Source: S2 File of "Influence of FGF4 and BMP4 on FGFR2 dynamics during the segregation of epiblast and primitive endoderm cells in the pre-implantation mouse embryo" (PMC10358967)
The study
The authors made a knock-in mouse line that reports expression of the FGF receptor gene Fgfr2, and used live imaging, immunostaining and drug or growth factor treatments to study the receptor in pre-implantation embryos.

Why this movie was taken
It is the middle of three time-lapses (E1.5–E2.5, E2.5–E3.5, E3.5–E4.5) describing the reporter in culture; no treatment is mentioned. Embryos carry eGFP with a nuclear localisation signal, joined by P2A downstream of endogenous Fgfr2, so green marks cells expressing the gene, not where the receptor sits. Grey is transmitted light. Several embryos lie in a row in one field, in KSOM medium at 37°C and 5% CO2; glass pipette tips were used to contain them (probably the long bars). Spinning disk confocal, 1 µm z-steps; whether frames are single planes or projections is not stated. The printed clock runs from 0 to 29 h over 30 frames, about 1 h apart. Scale bar 90 µm.

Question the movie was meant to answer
When and in which cells of the embryo does the Fgfr2 reporter signal appear or change over this period?

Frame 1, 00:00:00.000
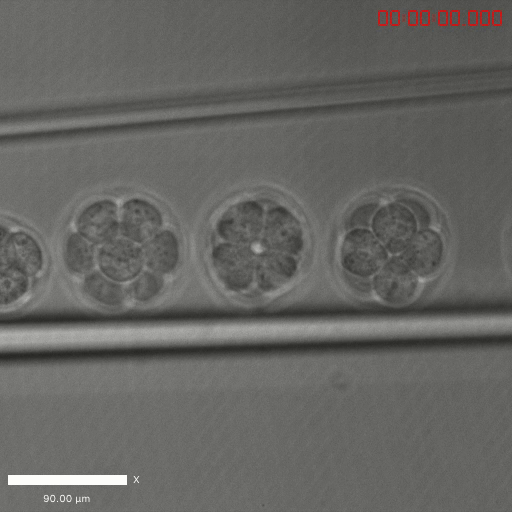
These are mouse embryos at about the 8-cell stage, each a cluster of blastomeres inside its zona pellucida, the glycoprotein shell that holds them together. From other work, 8-cell blastomeres next compact: E-cadherin contacts spread, cortical actomyosin pulls the cells together, and each cell gains an outer apical domain. Later divisions yield outer cells, which become trophectoderm and pump fluid to form the blastocoel, and inner cells, which form the inner cell mass. Within that mass, FGF4 from prospective epiblast signals through FGFR1 and FGFR2 to promote primitive endoderm, and both receptors are also found in trophectoderm (PMC9667143). Fgfr2 mRNA and protein are higher in outer than inner cells already at 16 cells (PMC3843820), so the movie can test whether its gene turns on first by position or within the inner cell mass. The nuclear eGFP reports Fgfr2 expression with a delay for translation and fluorophore maturation, and, if stable, may outlast transcription.

At the start, compaction is absent or only beginning. Blastomeres in the complete embryos at either end of the row are still rounded, with deep clefts between them, whereas the middle embryo's cells meet along straighter, broader contacts, so it is probably slightly ahead. No nucleus shows detectable eGFP, so Fgfr2 expression is off or below detection; the embryos are slightly out of focus, which would hide a dim nucleus.

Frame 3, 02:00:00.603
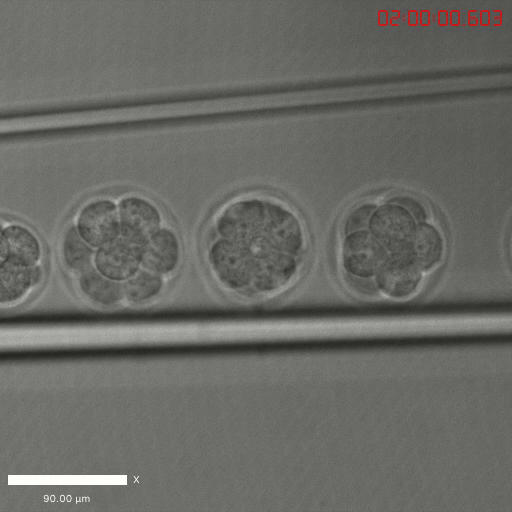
The middle embryo is compacting. Over two hours its blastomeres have flattened against one another, so most clefts between them are shallower, the borders between cells have become hard to trace and the outline is smoother and nearly round. The bright gap where its cells met at the centre has also shrunk, and beside it a separate rounded body about 16 µm across, half the width of a blastomere, has been outlined since 1 h; its size suggests a polar body or fragment. In other work on mouse embryos, contractile actomyosin pulls blastomeres into wider contact, with myosin II-A the main motor (PMC8096435), while E-cadherin adhesions hold the contacts; that is probably what drives the change here.

The complete embryos on either side lag. Their central cell borders have blurred, partly perhaps with focus, and some neighbours appear to meet more broadly, but individual blastomeres still bulge outward. This supports the earlier reading that the middle embryo was ahead, and suggests that each embryo follows its own timing in the shared medium.

No nucleus shows detectable eGFP, so this embryo's compaction is under way before any visible Fgfr2 reporter signal.

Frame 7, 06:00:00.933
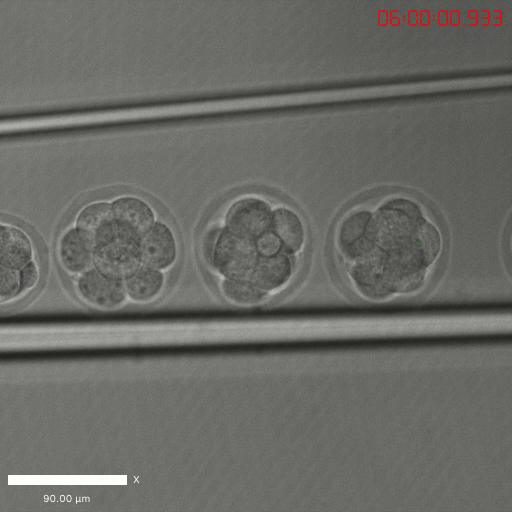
The middle embryo stayed compacted until about 4 h, then its cells rounded up from 5 h, so clefts have reopened and the outline is lobed again. The cells are probably entering or completing the 8-to-16-cell division. In other work, dividing blastomeres of compacted embryos round up and bulge out, so morulae partly decompact while they divide (PMC2781390, PMC4034423); here, the nuclei with dark nucleoli seen earlier are also no longer distinct. I cannot count the daughters. The 16 µm body at the centre now stands out sharply. It is unchanged in size and was present before any cell rounded, which fits a polar body or fragment rather than a product of this division.

The embryo to its right compacted later, with borders fading by 5 h, and now has a newly distinct rounded cell at its edge, perhaps from division. The left embryo remains lobed with visible nucleoli, so it still lags in compaction.

The first faint eGFP specks appear: one in an outer cell of the right embryo and one or two in the cropped embryo at the row's left end, one of them over a nucleus. All are smaller than a nucleus and could be early Fgfr2 expression or noise; only persistence will tell.

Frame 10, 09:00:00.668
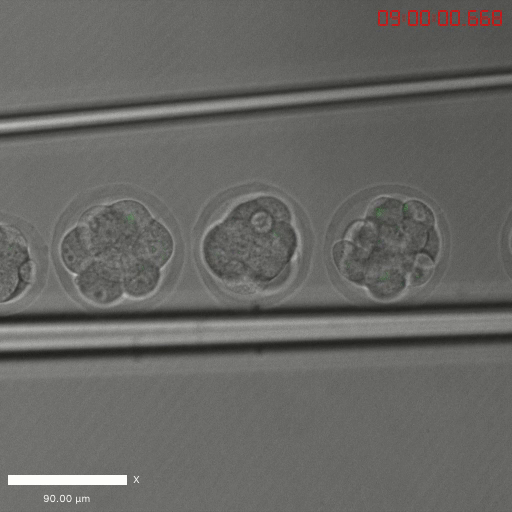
Weak Fgfr2 reporter signal is probably starting in the right embryo around its 8-to-16-cell division. Nuclear eGFP that was a lone speck at 6 h appears in about four separate cells at 7 h, is clear in only one at 8 h, and lies as larger, faint patches in at least three outer-lying cells at 9 h. Recurrence makes noise a less likely explanation for the first speck, though I cannot follow individual nuclei. The dip coincides with cell rounding, and by 9 h many smaller cells have appeared, so nuclear eGFP may have dispersed at mitosis and re-entered daughter nuclei; focus could also contribute.

The middle embryo has recompacted into a smooth mass, supporting a temporary, division-linked loss of compaction. Its small round body persists and shifts, as a polar body or fragment could. The left embryo is now compacting, its inner borders blurred and clefts shallower. One of its upper nuclei became faintly eGFP-positive at 8 h and is stronger at 9 h, despite no obvious division. In the cropped embryo, the nucleus flagged at 6 h stays faintly positive at the same place through 9 h, again without visible division. Expression therefore probably does not require reaching 16 cells.

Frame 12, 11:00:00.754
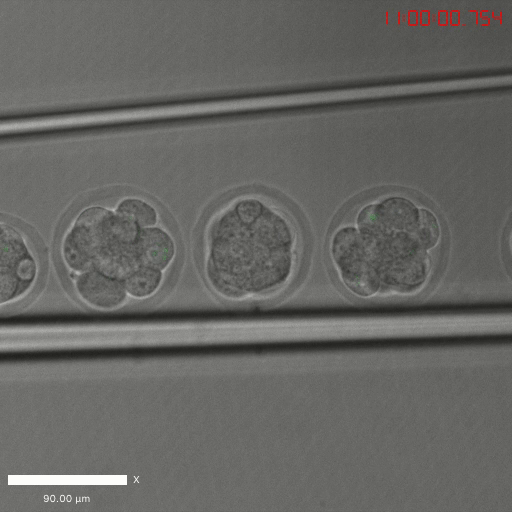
The left embryo is now probably entering its 8-to-16-cell division, as its neighbours did earlier. It was still compacted at 10 h, but by 11 h its cells have rounded apart and the clefts have deepened. One lower blastomere has lost its visible nucleus and nucleolus, as expected if the nuclear envelope has broken down, while others keep theirs, so entry into mitosis looks staggered. The eGFP patch in an upper cell brightened through 10 h, then vanished as that region rounded, consistent with mitotic dispersal or a focus change. Two faint patches lie in a neighbouring cell that still has its nucleus and was barely positive before.

The right embryo is partly recompacting: many small, separate cells have merged into broader lobes. Two outer-lying cells were brightest at 10 h, but only one is clearly positive at 11 h. In the cropped embryo beyond the left one, the nucleus that has been faintly positive since 6 h is brighter at 10 and 11 h, so this is sustained signal.

The middle embryo stays smoothly compacted with almost no eGFP, so Fgfr2 reporter level does not simply follow compaction. Differing reporter genotype is possible.

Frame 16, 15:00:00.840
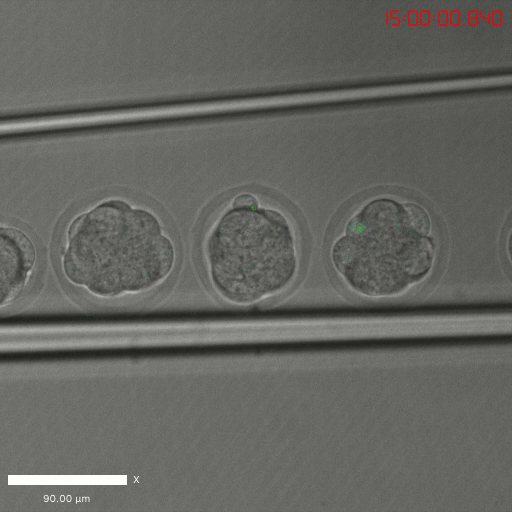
The left embryo has divided and recompacted, completing the sequence its neighbours went through. At 12 and 13 h its rounded blastomeres gave way to more, smaller cells, some overlying others. By 14 h they were spreading onto one another, and by 15 h most internal borders have faded and the clefts are shallow. Restored adhesion and cortical tension after mitosis probably drive this. In other work, this division yields few inner cells directly and more move inside afterwards (PMC4034423); their positions cannot be resolved here. Its nuclear eGFP dropped below detection at 12 h while cells were rounded, as expected if envelope breakdown releases it. A streak at 13 h follows cell borders rather than a nucleus, so some faint signal is not nuclear reporter, and by 15 h only scattered specks remain.

In the right embryo, one outer-lying cell keeps nuclear eGFP from 11 to 15 h, brightening as it goes, suggesting sustained Fgfr2 expression or stable reporter. Two other outer cells hold weaker signal from about 12 to 14 h, then fade, perhaps with focus.

The middle embryo's small body now protrudes beneath the zona, favouring a polar body or fragment. A compact eGFP spot has persisted at its base since 13 h; it could be a nucleus or autofluorescence. No inner-cell bias is evident.

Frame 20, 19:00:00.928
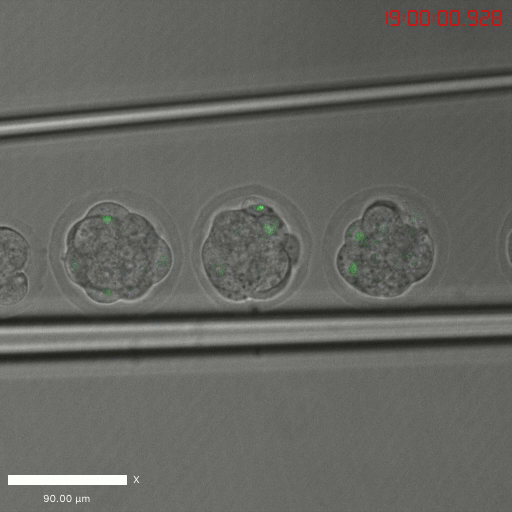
Fgfr2 reporter now appears mainly in outer cells, giving the first hint of a positional bias. In the left embryo, faint signal at 16 h grows to nuclear eGFP in about four cells spaced around the edge by 18 to 19 h, while its centre stays nearly negative. This fits the higher Fgfr2 found in outer cells at the 16-cell stage (PMC3843820), though inner nuclei may be out of focus or dimmed by depth.

The middle embryo shows its first weak patches at 16 to 17 h, and by 19 h has a nuclear-sized patch in an outer cell and a fainter one on the opposite side, so the suggestion that it lacked the reporter is now unlikely. It is also losing its smooth shape: curved clefts mark it at 17 h, a distinct rounded cell appears at 18 h and another bulges from its side at 19 h. A second round of division, about 13 h after the first, is the likeliest cause. The spot beside its small body is the brightest seen so far, yet remains ambiguous.

The right embryo keeps eGFP in two neighbouring outer cells, with weaker patches nearer its centre. In the cropped left-hand embryo, an eGFP patch seen at 18 h is gone at 19 h, when two rounded cells lie there, probably after mitosis.

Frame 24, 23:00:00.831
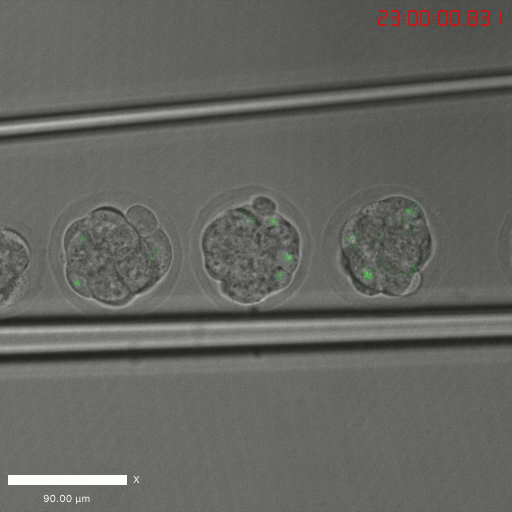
The right embryo has probably passed through a second round of divisions, toward the 32-cell stage, and recompacted. Cells bulged out at 20 and 21 h, were drawn back in by 22 h, and lie in a nearly smooth mass at 23 h. One bulging cell carried eGFP, and more separate nuclei are now positive than the two at 19 h. The brightest are in outer cells, but faint specks over the interior mean inner expression cannot be excluded.

The left embryo again lags: clefts deepened at 22 h and a rounded, eGFP-negative cell now protrudes, probably in or just after mitosis. Its faint signals remain mostly peripheral.

The middle embryo still had bulging cells at 20 and 21 h and drew them in by about 22 h without opening a visible cavity, which supports division as the cause of its clefts. By 23 h about four nuclei along one side show reporter, strengthening the outer bias. The spot near its small body lay within that body at 20 h, shrank through 22 h and is gone at 23 h. The body has stayed about 16 µm since before the first division seen here, so it is more likely a polar body or fragment than a cell excluded later, and its spot may not report embryonic Fgfr2 expression.

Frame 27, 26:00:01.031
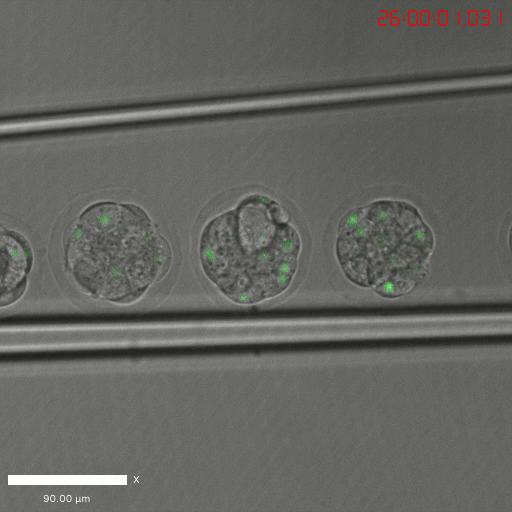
The middle embryo is probably starting to cavitate. It had no clear space at 24 h, a small bright patch just beneath its surface by 25 h, and a roughly 30–40 µm oval lumen by 26 h, roofed by a thin layer with eGFP at its outer edge. In other work, trophectoderm pumps sodium inward with Na⁺/K⁺-ATPase, water follows, and tight junctions hold the fluid in. The fast growth and off-centre position fit a blastocoel, though a large vacuole in one cell is possible. Reporter nuclei lie mainly around the periphery, strengthening the outer bias, but one or two fainter signals lie deeper. The small body held a compact eGFP spot at 25 h, smaller than the embryo's nuclei; its unchanged size still favours a polar body or fragment.

In the right embryo, two eGFP-negative cells bulged at 24 h and were being drawn back by 25 h, when reporter appeared in that region, consistent with nuclear import after mitosis. More nuclei are now positive.

The left embryo has recompacted, its protruding cell incorporated, and has no visible cavity. Reporter is now detectable in about five of its nuclei, more signal in total than at any earlier time though each is dimmer than the brightest in its neighbours; one weak nucleus lies away from the edge.

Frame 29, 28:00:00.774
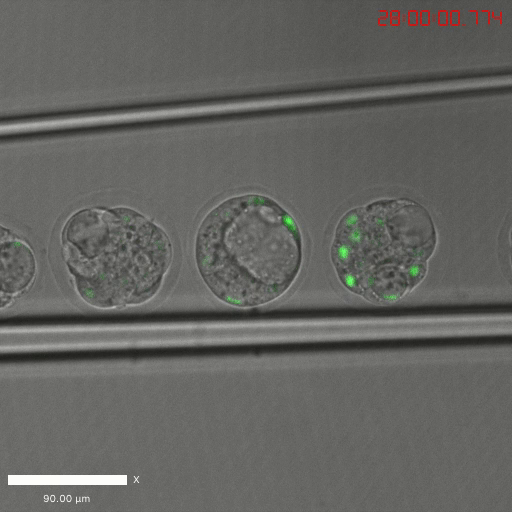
The middle embryo is now almost certainly a blastocyst with an expanding blastocoel. Its lumen grew from about 30–40 µm to nearly 60 µm, pushing the outline round and thinning the wall on one side while most cells stay massed opposite, the prospective inner cell mass. Its breadth makes a vacuole in one cell unlikely, and continued ion-driven water entry probably stretches the wall. Flattened nuclei with Fgfr2 reporter lie in this outer layer, including a bright one over the cavity, as expected for trophectoderm. The thick mass is nearly negative inside, though depth may hide signal. The small body no longer protrudes; an oval body at the cavity edge may be it, pressed between the swelling embryo and the zona.

The other two embryos each gained a clear, rounded compartment of roughly 30–35 µm between 27 and 28 h, after lobing at 27 h. The right embryo also shows a second, coarser rounded structure of about 30 µm near its edge. These are probably early cavities, and fluid is known to collect in several pockets that later merge (PMC6912163), although swollen cells or vacuoles are possible. The right embryo's reporter nuclei brightened, mostly peripherally, whereas the left's remain faint, so reporter level does not simply track cavitation.

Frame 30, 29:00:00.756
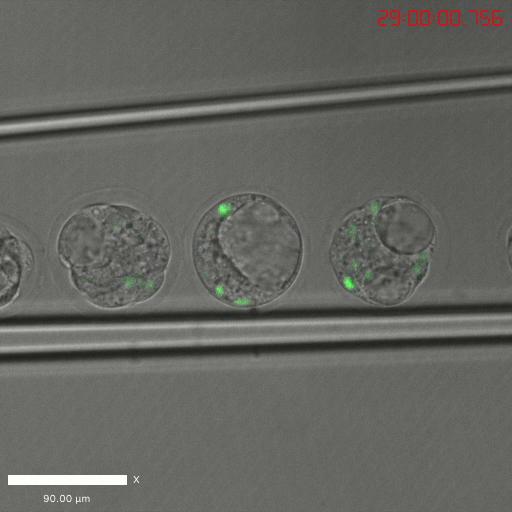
All three complete embryos are now probably accumulating fluid, so cavitation looks general and only its timing differs. The middle blastocyst's lumen has widened to about 65–70 µm and stretched the wall opposite the cell mass thinner, while the embryo swelled slightly. The compartments in its neighbours have grown to roughly 40 µm. The right one is now sharply bounded and off-centre, which favours an early blastocoel, though a vacuole is not excluded. The second rounded structure in that embryo has also enlarged, to about 35 µm, and looks smoother, as a separate fluid pocket would. Continued sodium transport with water following is the likely driver.

In the middle embryo, the reporter nucleus over the cavity is no longer detected, and the bright nuclei lie at the edge of the cell mass. The right embryo now has only one strong nucleus, so the brightening I noted at 28 h was not sustained. Focus, small rotations or mitosis could explain such losses better than gene shut-off within an hour.

Overall, Fgfr2 reporter appeared before or around the 8-to-16-cell division and became mainly peripheral by early cavitation. The fainter interior signals do not establish any inner-cell-mass pattern.

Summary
Mouse embryos use adhesion and cortical tension to compact, division to create outer and inner cells, and an outer epithelium to pump in fluid. Here, uncompacted or barely compacting embryos at about the 8-cell stage (0 h) compacted on their own schedules: the middle by 2–4 h, the right partly by 5 h, the left around 9–10 h. Each then rounded up, probably in the 8-to-16-cell division (about 5–8 h in the middle, 6–9 h in the right, 11–13 h in the left), and recompacted. A second probable division wave followed at about 18–21 h in the middle, 20–24 h in the right and 22–25 h in the left. The middle embryo opened a cavity at 25–26 h that reached about 65–70 µm by 29 h, probably through sodium transport with water following. Its neighbours formed probable cavities at 27–28 h, the right perhaps with two fluid pockets. Fgfr2 reporter began faintly at 6–9 h, was nuclear-sized in the right and left embryos by 10 h and in all three by 17–19 h, and strengthened by 23–29 h, mainly in outer cells and unevenly between them.

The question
The movie answers this partly. No nuclei were detectably positive from 0 to 5 h, though early focus was poor. Weak signal began at 6 h in the right embryo as it entered its first observed division and in one nucleus of the cropped embryo, and at 8 h in the left, before their visible cells divided; the left's signal disappeared during division at 12 h and returned by 16 h. The middle became positive only at about 16 h. By 18–19 h reporter marked mainly peripheral cells, and at 26–29 h the brightest nuclei lay in the outer layer or at the edge of the cell mass, consistent with trophectoderm and with higher Fgfr2 in outer cells at 16 cells (PMC3843820). Outer cells differed strongly, and interior signals were present but several times dimmer than the brightest outer nuclei. Without lineage markers, known reporter genotype or known depth sampling, the movie cannot show that inner cells lack expression or reveal primitive endoderm bias. eGFP maturation delays onset, its stability obscures any shut-off, and some of the faintest signal is not nuclear.

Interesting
1. The left embryo began its 8-to-16-cell division about five hours after the others, yet it and the right embryo opened probable cavities in the same hour. Cavitation may depend partly on developmental time rather than division number; embryos whose cleavages all fail still accumulate fluid (PMC8096435). Confidence is low with three embryos; nuclear counts with H2B-mCherry in many embryos would test it.

2. Neighbouring outer cells differed greatly in reporter, and one right-embryo cell stayed positive and brightened from 11 to 15 h. Fgfr2 may switch on at different times or be inherited unequally. I am fairly confident of the heterogeneity, but not its cause; lineage tracking with full z-stacks, CDX2 staining and Fgfr2 RNA FISH could separate these from depth effects.

3. The middle embryo's small body was about 16 µm wide from 1 h, before any division seen here, and stayed that size to 25 h, so it is probably a polar body or fragment. It nevertheless held compact reporter-channel signal at 20 and 25 h, which may be autofluorescence or inherited eGFP rather than Fgfr2 expression. By 28 h it no longer protruded, perhaps because the swelling embryo pressed it against the zona. Confidence is moderate; membrane and DNA labels, with a non-reporter littermate as control, would settle it.

